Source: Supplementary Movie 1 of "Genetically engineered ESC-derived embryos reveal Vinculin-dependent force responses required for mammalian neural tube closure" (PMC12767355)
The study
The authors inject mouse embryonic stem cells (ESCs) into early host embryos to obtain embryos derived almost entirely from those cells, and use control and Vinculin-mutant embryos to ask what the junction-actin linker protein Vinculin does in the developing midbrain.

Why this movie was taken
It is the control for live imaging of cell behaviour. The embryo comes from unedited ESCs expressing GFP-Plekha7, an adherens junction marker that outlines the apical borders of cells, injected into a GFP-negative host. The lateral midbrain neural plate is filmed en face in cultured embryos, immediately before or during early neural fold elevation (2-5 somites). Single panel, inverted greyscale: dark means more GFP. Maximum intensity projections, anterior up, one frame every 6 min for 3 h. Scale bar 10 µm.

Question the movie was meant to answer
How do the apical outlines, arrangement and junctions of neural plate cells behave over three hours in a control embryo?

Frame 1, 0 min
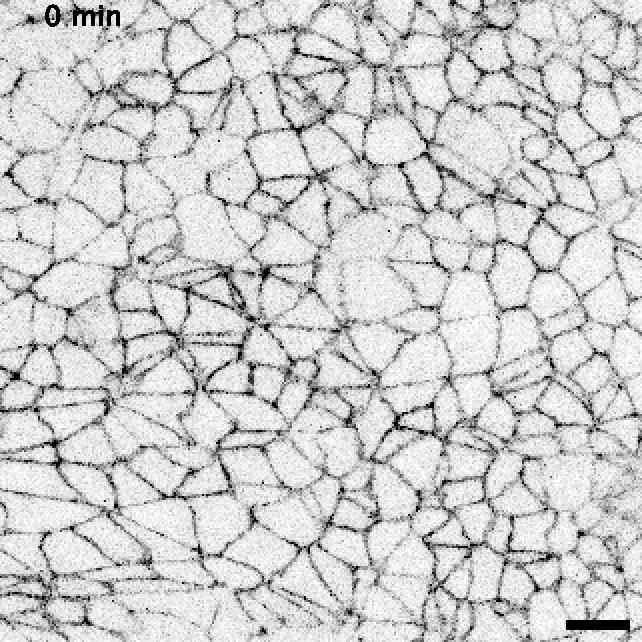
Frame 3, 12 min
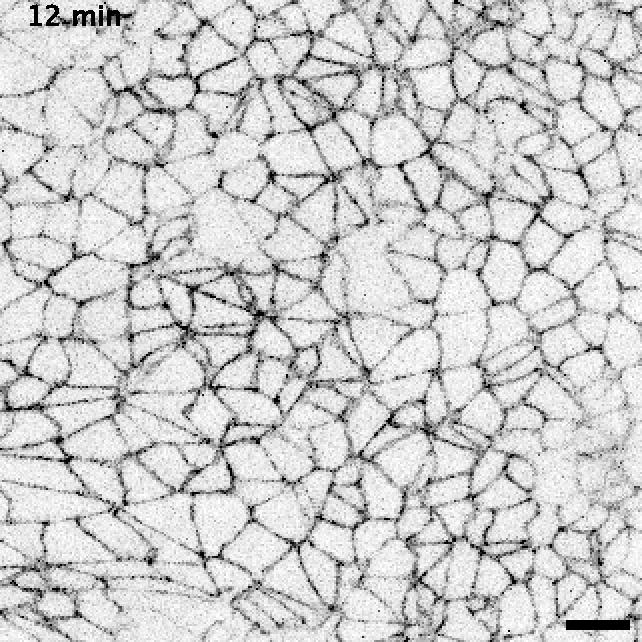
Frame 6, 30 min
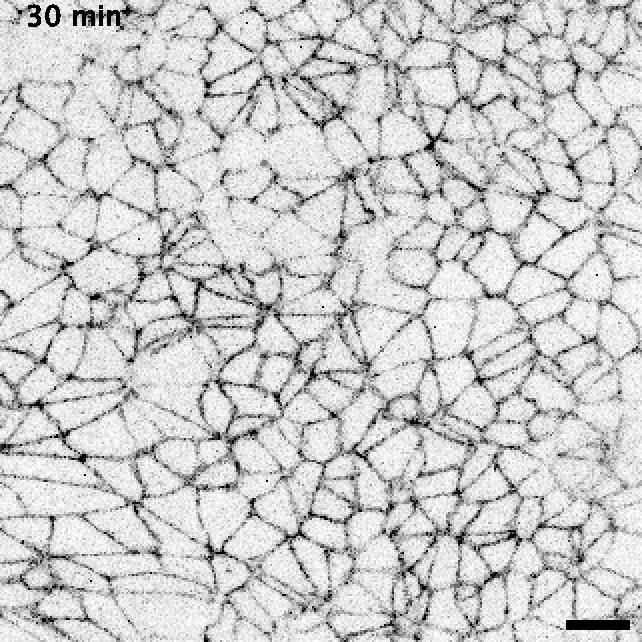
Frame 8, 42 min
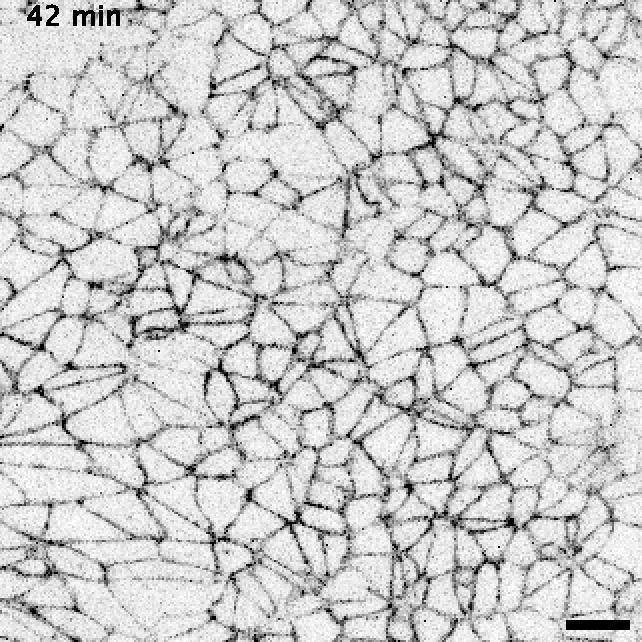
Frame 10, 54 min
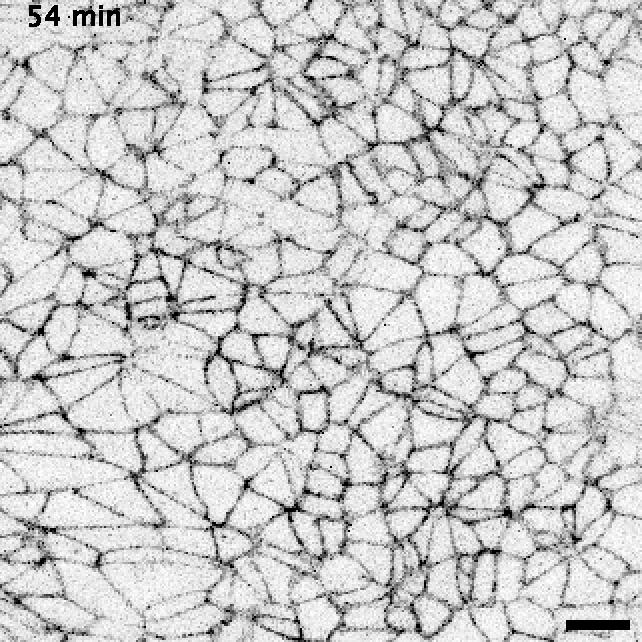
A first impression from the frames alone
Early compaction coincides with loss of a cohort of very large apices. Seen: several broad, pale, rounded apices are present together at 0-24 min, and most are replaced by smaller outlined apices by about 54-72 min. The notes place most of the area and width loss in this same window and stall afterwards. Established: in mouse midbrain, mitotic cells have the largest apices (cited in the notes). Inference: some of the early narrowing could come from a group of cells leaving mitosis and giving back apical space rather than from interphase constriction. That would also explain why compaction does not continue. Chance sampling in a small field is a strong alternative.

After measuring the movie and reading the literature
Dividing cells barely explain early tissue shrinkage
In one control mouse embryo the largest cell tops in the future midbrain do disappear in the first 70 minutes while the tissue shrinks by about a fifth, but eight probable dividing cells covered only 8% of the measured area, and 118 of 162 other cells that were followed shrank too.

The main gaps come first. This movie has no mitosis marker, the pale cells were picked by eye, only one control movie is available, and a projection cannot show whether the tissue tilted.

The observation stands. Between 0 and 72 min apices above 60 µm2 fall from 15 to 2 and above 40 µm2 from 66 to 36, and mean apical area drops from 29.8 to 24.1 µm2 and then levels off. Optical flow, independent of cell outlines and calibrated on imposed shrinkage, gives 18.4% loss, then slight re-expansion.

The broad apices are not one group. Of the 19 largest, 7 are pale and are replaced by small outlines, 1 turns pale and splits by 60 min, and 11 are well outlined and mostly just shrink. The paper's Figure 7A, which matches this field by eye, colours four of the eight as dividing. That midbrain mitotic cells have the largest apices is known (PMC10570144). So the reader was probably right about what the pale cells are.

The size of the effect is the problem. The eight cells cover 7.7% of measured area and give 13.0% of the loss; the rest still shrinks 17.4%, and enlarging the excluded zone does not change this. Of 162 non-pale cells followed singly, 118 shrank and 44 did not; together they lost 19.6%. Among cells below 40 µm2 at both ends, 77 of 110 shrank. This comes close to the reader's own refutation test.

Some results lean the other way. Pale cells lose more than their share, 17-18% of the loss at 24-36 min. Anterior tissue far from them shrinks less, -21.5% against -27.7%, and anterior tiles rich in pale cells keep slightly less area, though not significantly. Over all 56 tiles there is no relation, and posterior tiles run the opposite way. Large apices of both kinds contribute heavily: without those above 40 µm2 the loss is 13.2%.

The severe Vinculin mutant compacts similarly (-15.2%), the moderate one hardly (-4.1%); neither tests mitosis. The paper's four controls show the same front-loaded loss, 31.07 to 25.84 to 24.29 µm2, and its fixed embryos show the whole area distribution shifting smaller. Figure 7A shows no coloured divisions late, but only divisions begun in the first 90 min were analysed, so it does not show that mitosis stopped.

The ordinary account, tissue-wide apical constriction (PMC7655103), fits best, with tilt or settling as possible contributors. The cause itself is untested. What remains new is a one-movie area budget with a mostly negative answer.

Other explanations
1. Mitotic exit is the main cause of early compaction and of the stall: about 4%. For: pale cells mostly resolve at 24-60 min and lose more than their share. Against: their whole starting area is 7-8% of the field, under half of the 18.4% loss; the rest shrinks without them. The absence of coloured dividing cells after 60 min in Figure 7A is not evidence of a stop, because the authors analysed only divisions that began in the first 90 min.
2. Regression to the mean explains part of the size dependence (cells starting <20 µm2 grew 21%) but not a falling mean or negative material strain. As sole cause about 3%.
3. Tilt or foreshortening during elevation, or settling after mounting: about 35% as a substantial contributor. For: early onset in the control and the severe mutant, mediolateral first, field displacement in early frames. Against: anterior-posterior loss too; fixed unmounted-for-live-imaging controls also fall from roughly 36 to 28 µm2 between pre- and early elevation (read off Figure 3E). No z data.
4. Segmentation or contrast artefact: some early areas are merged, but flow without segmentation gives the same loss. As sole cause <3%.
5. Chance clustering of divisions at the start: about 75% for the early cluster; the paper counts about 13 divisions per control movie.

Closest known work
PMC10570144 (opened at passages) is nearest: mitotic cells of early mouse midbrain have the largest apical areas in the epithelium and stay larger until G1. Same behaviour and region, fixed embryos; no tissue-area budget over time.
PMC12767355 (source, opened): same movie; area loss and dividing cells shown, attribution not tested.
PMC6633395 (opened at passages): in mouse spinal neuropore apical areas fall as cells leave M phase, and cell-cycle arrest prevents widening after Rock inhibition. Related idea; other region, perturbed.
PMC7655103 (opened at passages; abstract): lateral midbrain cells undergo synchronous apical constriction in elevation, the ordinary explanation here.
PMC6957215 (abstract only): model of nuclear movements promoting apical expansion.
Left as new: only a one-movie area budget, with a mostly negative answer.

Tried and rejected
Automated pale-cell detection (weak border plus area) missed cells evident by eye at 0 min. Empty-disc census at threshold 95 mixes in ordinary cells; in mutants it counts adhesion gaps, so no mutant mitosis count is claimed. Binning by starting area is biased by regression to the mean. Single-cell tracking leaves out cells that divide and 125 of 288 segments, so it was paired with the flow budget; one pale cell (3) was wrongly tracked as single and removed. Flow is smoothed over about 4 µm and pale interiors have little texture, hence the dilated-rim test and the whole-area bound.

